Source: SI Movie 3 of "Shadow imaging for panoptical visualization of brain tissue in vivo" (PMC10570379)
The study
The authors label the fluid between cells in living mouse brain tissue with a fluorescent dye and image it with ordinary light microscopes (confocal, light-sheet, 2-photon), in cultured slices, acute slices and the intact brain.

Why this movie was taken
It is one of three example confocal z-stacks from organotypic hippocampal slices (CA1 area, wild-type mouse, cultured up to 14 days). The living slice is bathed in a dye that does not cross cell membranes (Calcein, 100 µM, according to the figure that cites this movie). The dye marks the extracellular space; the cells themselves are not labelled. Grey scale, single panel; the contrast appears inverted, so that dye is dark and dye-free areas are bright (judged from the frames). Successive frames are focal planes, not time points: 42 planes, 0.5 µm apart according to the methods. The direction of the focus is not stated. The methods give a field of 125 × 125 µm, but the movie may be cropped or rescaled; no scale bar or clock is seen in the first and last frames.

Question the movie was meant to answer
What can be seen of the tissue's structure when only the extracellular fluid is labelled, and how do the view and the image quality compare from plane to plane?

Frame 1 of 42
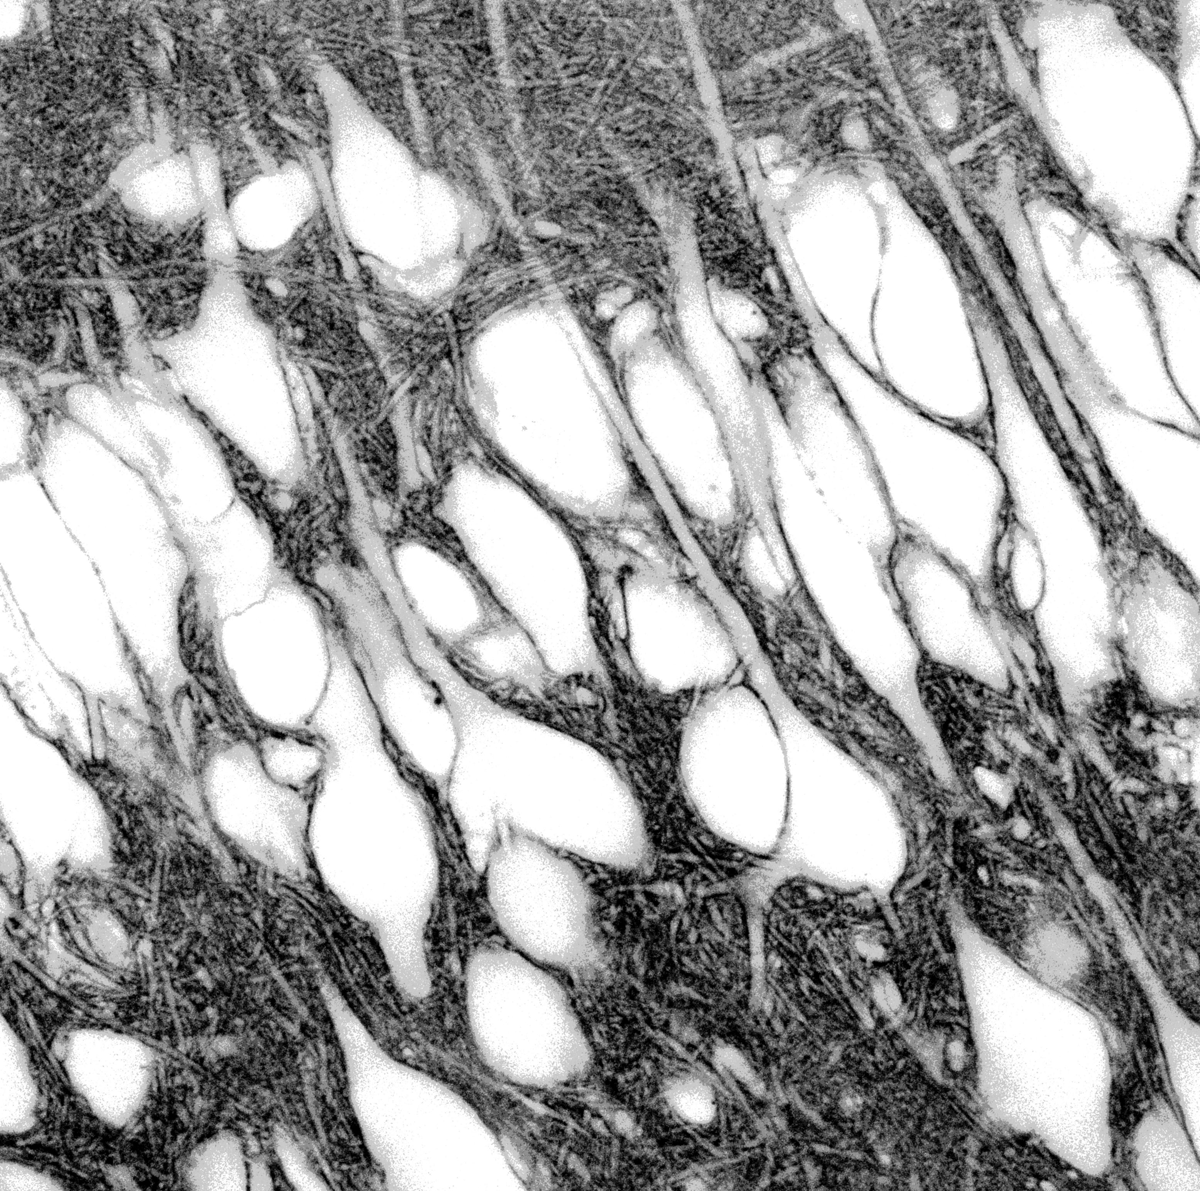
This is the CA1 pyramidal cell layer of a living hippocampal slice, where excitatory neurons stand roughly in parallel. Each soma sends an apical dendrite toward one side, probably stratum radiatum, and shorter basal dendrites toward the other, probably stratum oriens; axons, dendrites and glial processes weave between them as neuropil. The fluid in the clefts around all these cells carries ions, transmitters and nutrients, and here it also carries Calcein, which intact membranes keep out. Cells therefore appear as dye-free shadows, and the stack will test how much of their anatomy can be followed through depth from the fluid alone.

In this plane the somata exclude the dye almost completely, so their membranes are probably intact, although many interiors sit at the top of the display range and could hide slight entry. One neuron's soma continues into a long, straight apical dendrite and gives off thin basal branches at its opposite pole. Where somata press together, a single thin line of fluid separates them; in living tissue such gaps range from tens to several hundreds of nanometres (PMC10242443), so the line's width need not be the true gap. The neuropil holds dye in a fine mesh around densely packed thin processes. The somata are spread over several tiers, as is common when CA1 loosens in culture. Small rounded profiles may be soma caps, interneurons or glia; shape alone cannot decide.

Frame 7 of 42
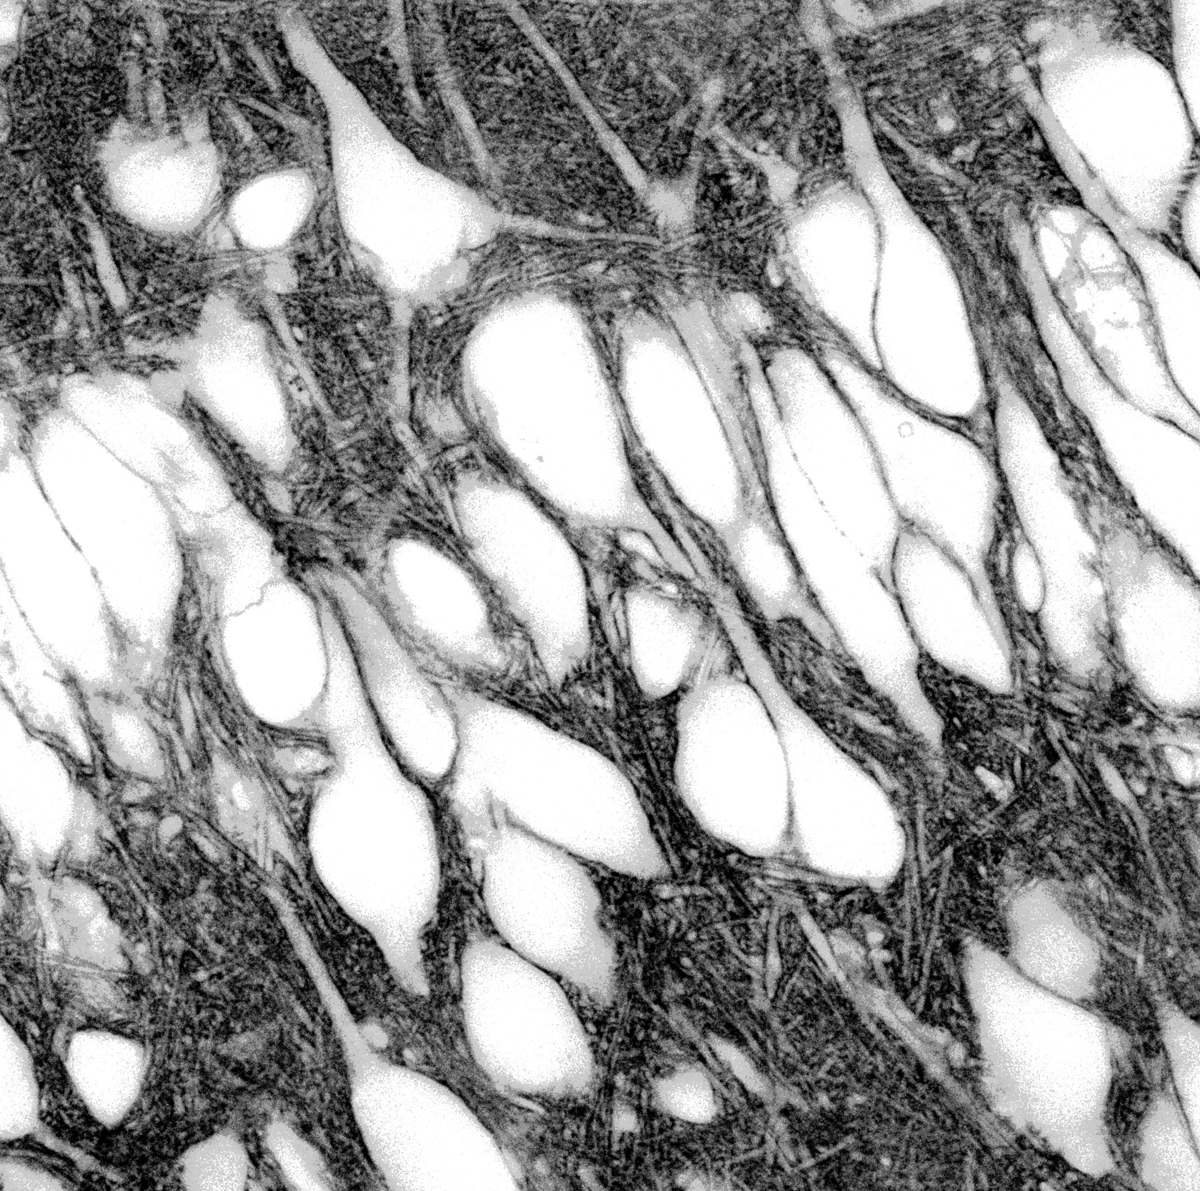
The focus has stepped nominally 3 µm through the layer, so these differences are anatomy at another depth, not movement or growth. Most somata persist with slightly altered outlines, as expected of cell bodies much thicker than this step, whereas many thin dendrites and axons slip in and out of the plane. One of two tightly apposed neurons, blunt-ended before, now shows its apical dendrite leaving the soma. Another soma nearer stratum radiatum sends out a thin side branch that reaches a forked junction, probably a dividing apical dendrite; whether they touch is unclear. The basal branches of the soma pair deeper in the layer have mostly left the plane, replaced by crossing neuropil fibres.

A faint rounded profile beside a diamond-shaped neuron has enlarged into a broader body with a dye-filled cleft between them, so it was probably the cap of a cell. Elsewhere, dye lines divide one cell-sized outline into rounded compartments, either clustered processes or a damaged, vacuolated cell.

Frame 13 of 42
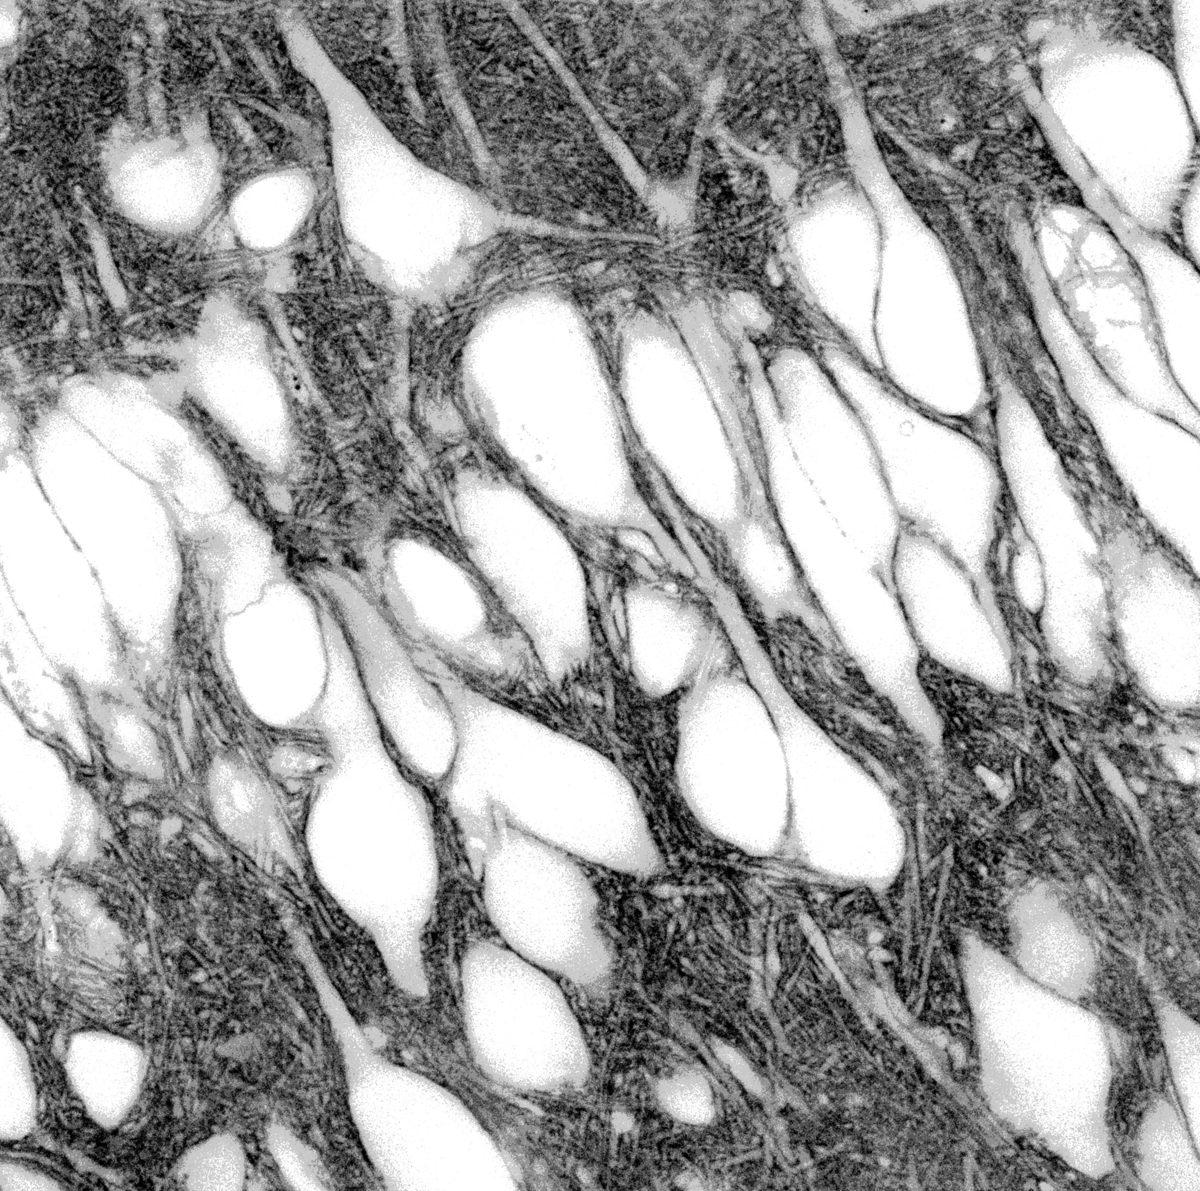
The section reverses its path through the pyramidal layer. It creeps on past the previous plane until about frames 8 to 10, then turns back, so the cells in view are ones already passed and the scene closely matches that of frames 5 and 6. The lower of two rounded bodies below the two-lobed neuron shows the turn: its cut area grows by about a quarter from frame 1 to frame 9, then begins to shrink. The turn is gradual and comes slightly later toward radiatum than toward oriens. Probably the living slice was settling or tilting against the focus drive, although an uneven drive is not excluded.

Beside the spindle-shaped neuron, a faint patch fills out again into the pale, elongated body that lay there in the first plane, so it is a known cell returning, not a new one. The pyramidal somata still exclude Calcein, and the side branch reaching toward the forked dendrite stays in view because the section has hardly moved on. Fluid clefts between apposed neurons keep nearly the same course on both passes. So do the partitions in the compartmented profile, which are therefore real structures with some depth; this does not yet separate clustered processes from a damaged cell.

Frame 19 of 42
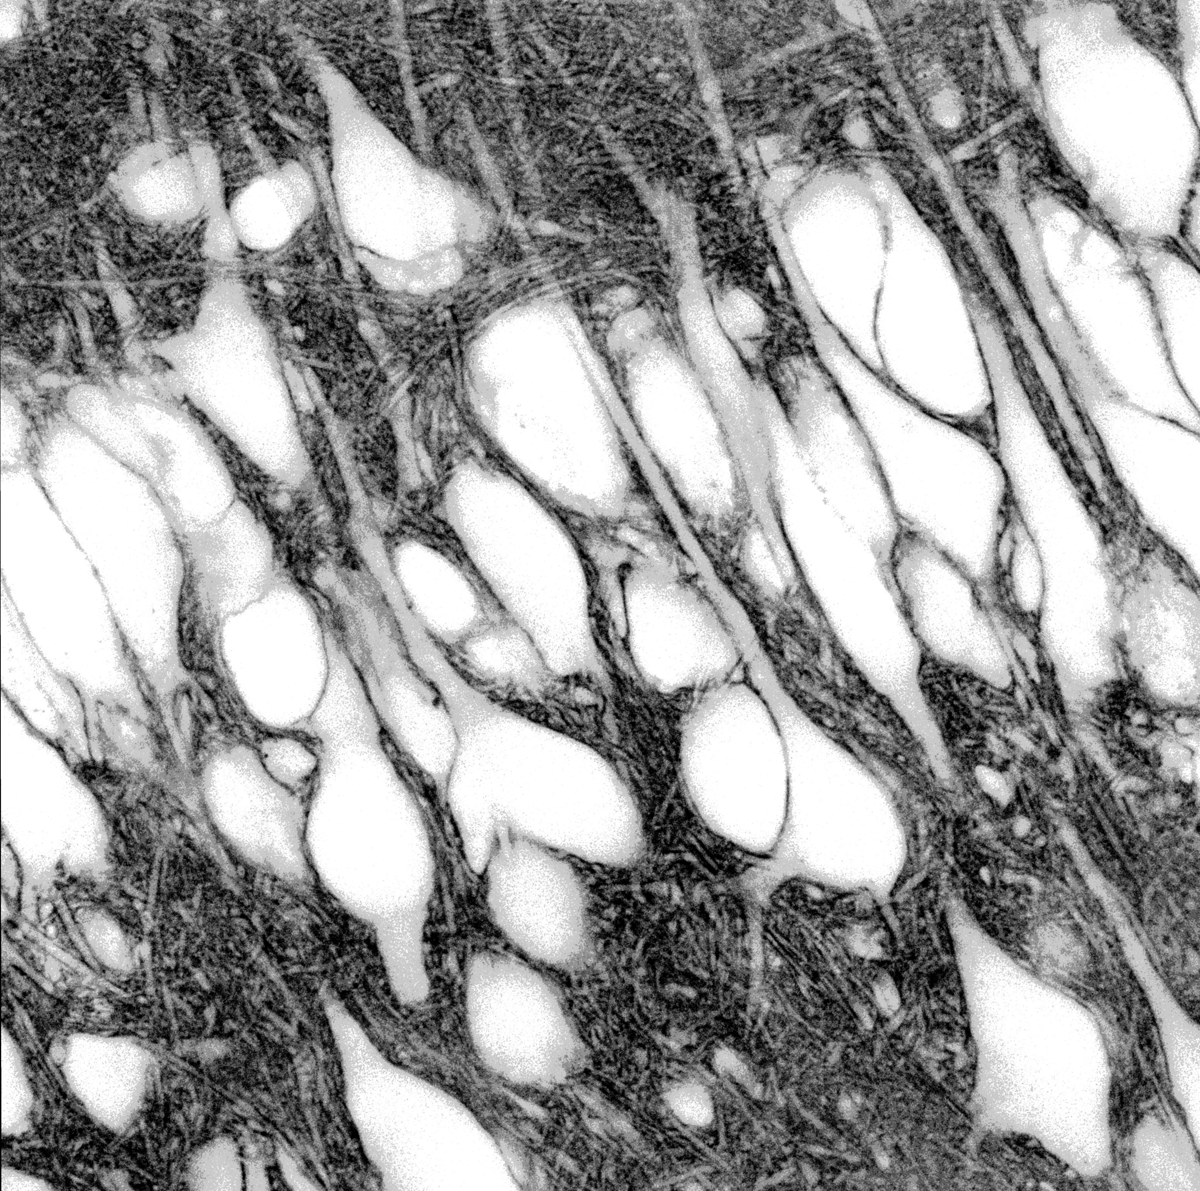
The section has returned to the tissue where it started, so the dendrites now joining their somata are the ones seen in the first plane and none is growing. Frame 19 repeats frame 1 almost cell for cell, although slightly tilted: the best match comes at about frame 17 toward oriens and 19 to 20 toward radiatum. In the tightly apposed pair, the neuron with the long apical dendrite regains its broadened base, a descending process that is very probably a basal dendrite, and a finer spike from its lower tip. The broad two-lobed neuron nearby again connects to a long apical dendrite. The forked junction leads into its thick trunk running down between the somata, which supports a dividing apical dendrite; the side branch that pointed at it has largely left the plane, so their contact stays unproven.

The compartmented profile loses most partitions and becomes a smoother, soma-like body, as it was at the start. The partitions thus lie to one side of it, which favours processes overlying or indenting a cell, or vacuoles confined to that side, over compartments throughout. Beside the diamond-shaped neuron, the rounded cell shrinks and fades again. The second pass finds somata and clefts with nearly the same outlines and no visible dye entry, so the cells apparently stayed stable between the two views.

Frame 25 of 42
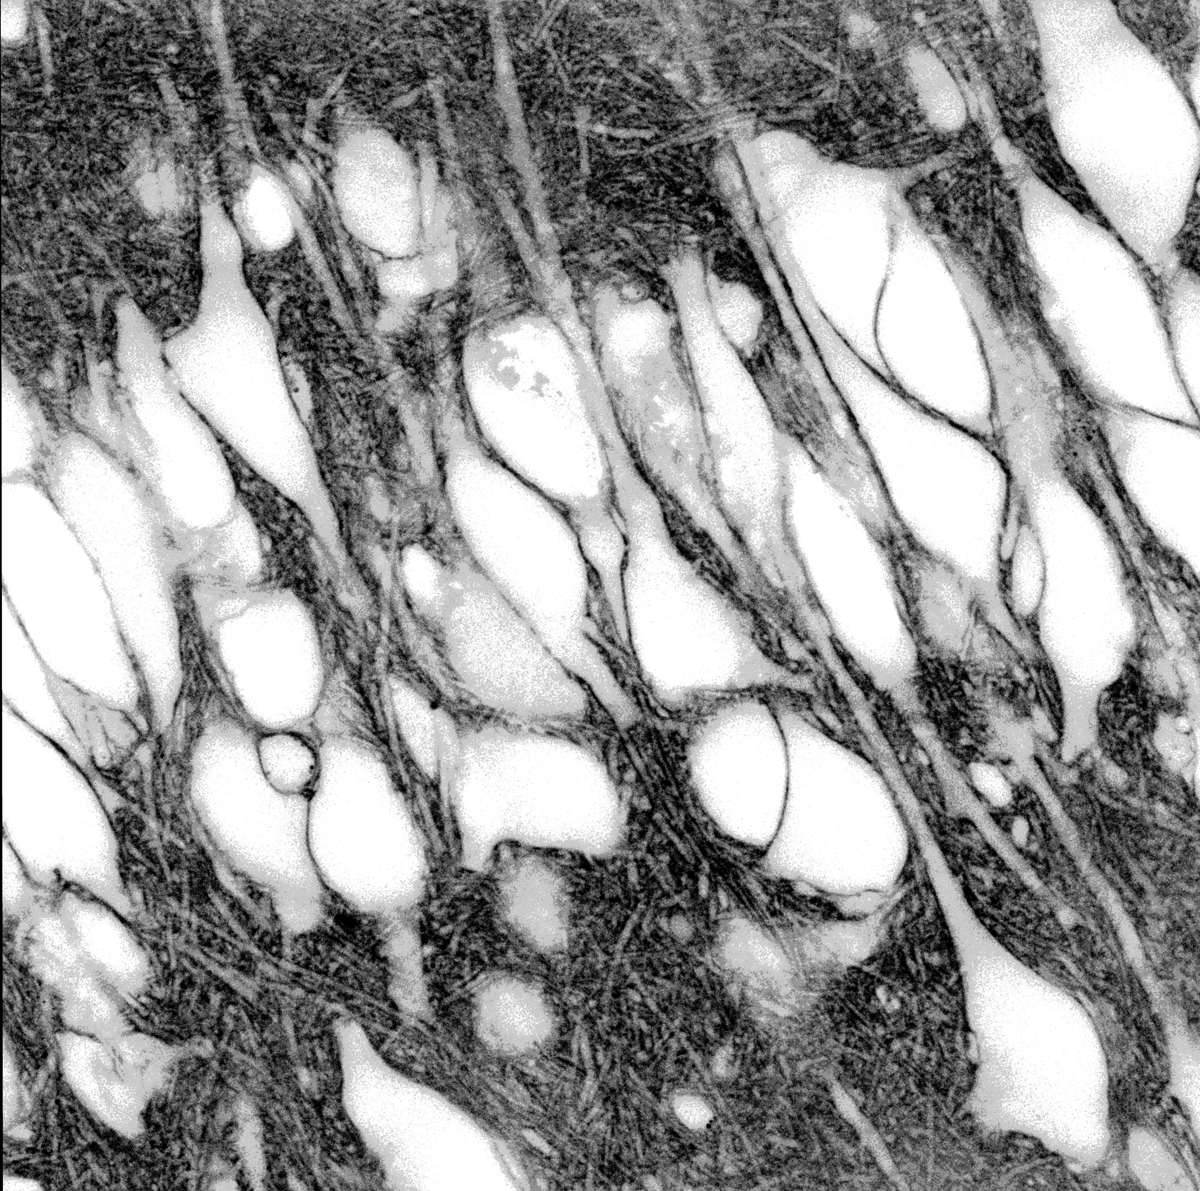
Beyond the planes already visited, the pyramidal layer proves to be tightly interlocked: one neuron's apical dendrite threads between the somata of others. The diamond-shaped neuron, which tapered to a tip before, now connects to a long apical dendrite that passes the apposed pair toward the presumed radiatum. The pair loses its own apical dendrite and basal branches as the plane moves into closed parts of the somata, yet the fluid cleft between them persists. Next to the pair, a rounded soma becomes triangular, with an apical dendrite and a process from its base, so it is very probably pyramidal too.

Above the two-lobed neuron, a small profile expands steadily into a pale body, probably another soma entering the plane, while that neuron's apical dendrite leaves. The two rounded bodies below it shrink and fade, as caps do. Grey patches now appear inside one large soma; with neighbouring somata still dye-free, this is more likely blur from structures near its edge than Calcein leaking in, though leakage is not excluded.

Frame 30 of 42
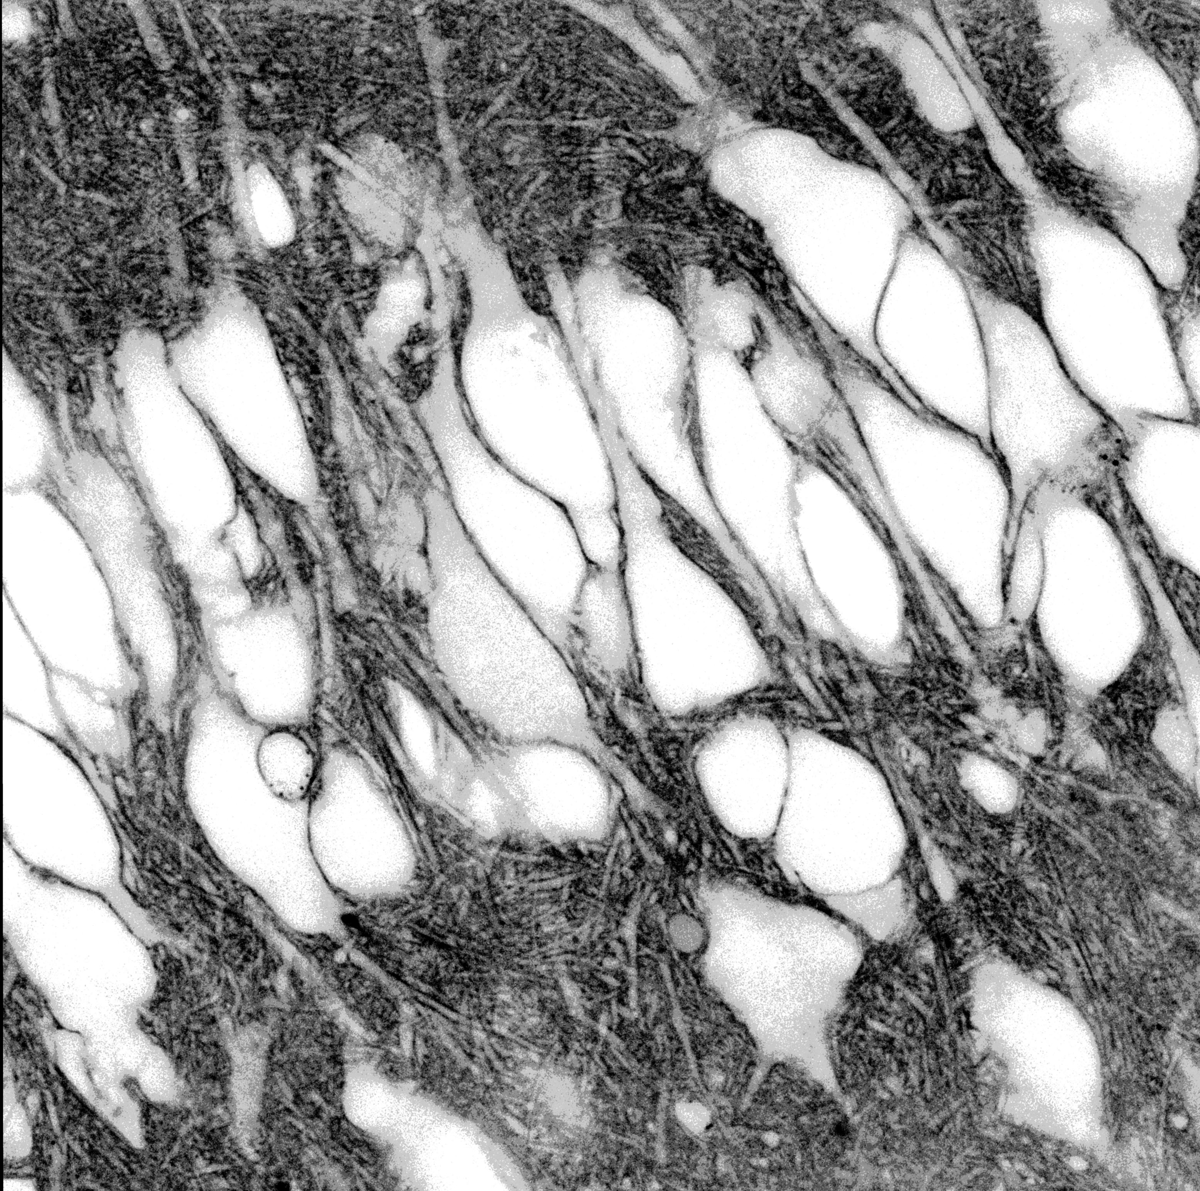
The neurons of CA1 keep exchanging places in the optical section, and a further cell appears on the presumed oriens side. Beneath the apposed pair, a faint patch becomes a broad, angular soma with two thin processes at its base. These suit basal dendrites of a pyramidal neuron, but with no apical dendrite visible an interneuron remains possible. The small, sharply rimmed grey disc beside it is perhaps a process cut end-on.

The pale body above the two-lobed neuron now tapers into a long process toward radiatum, so it is very probably pyramidal. The diamond-shaped neuron loses most of its apical dendrite and rounds off, while the two rounded bodies disappear, confirming them as caps.

The soma with grey patches gains a broad apical dendrite as the patches shrink almost to nothing. Calcein leaking into its cytoplasm should not clear with depth, so blur from its edge or overlying structures is now favoured.

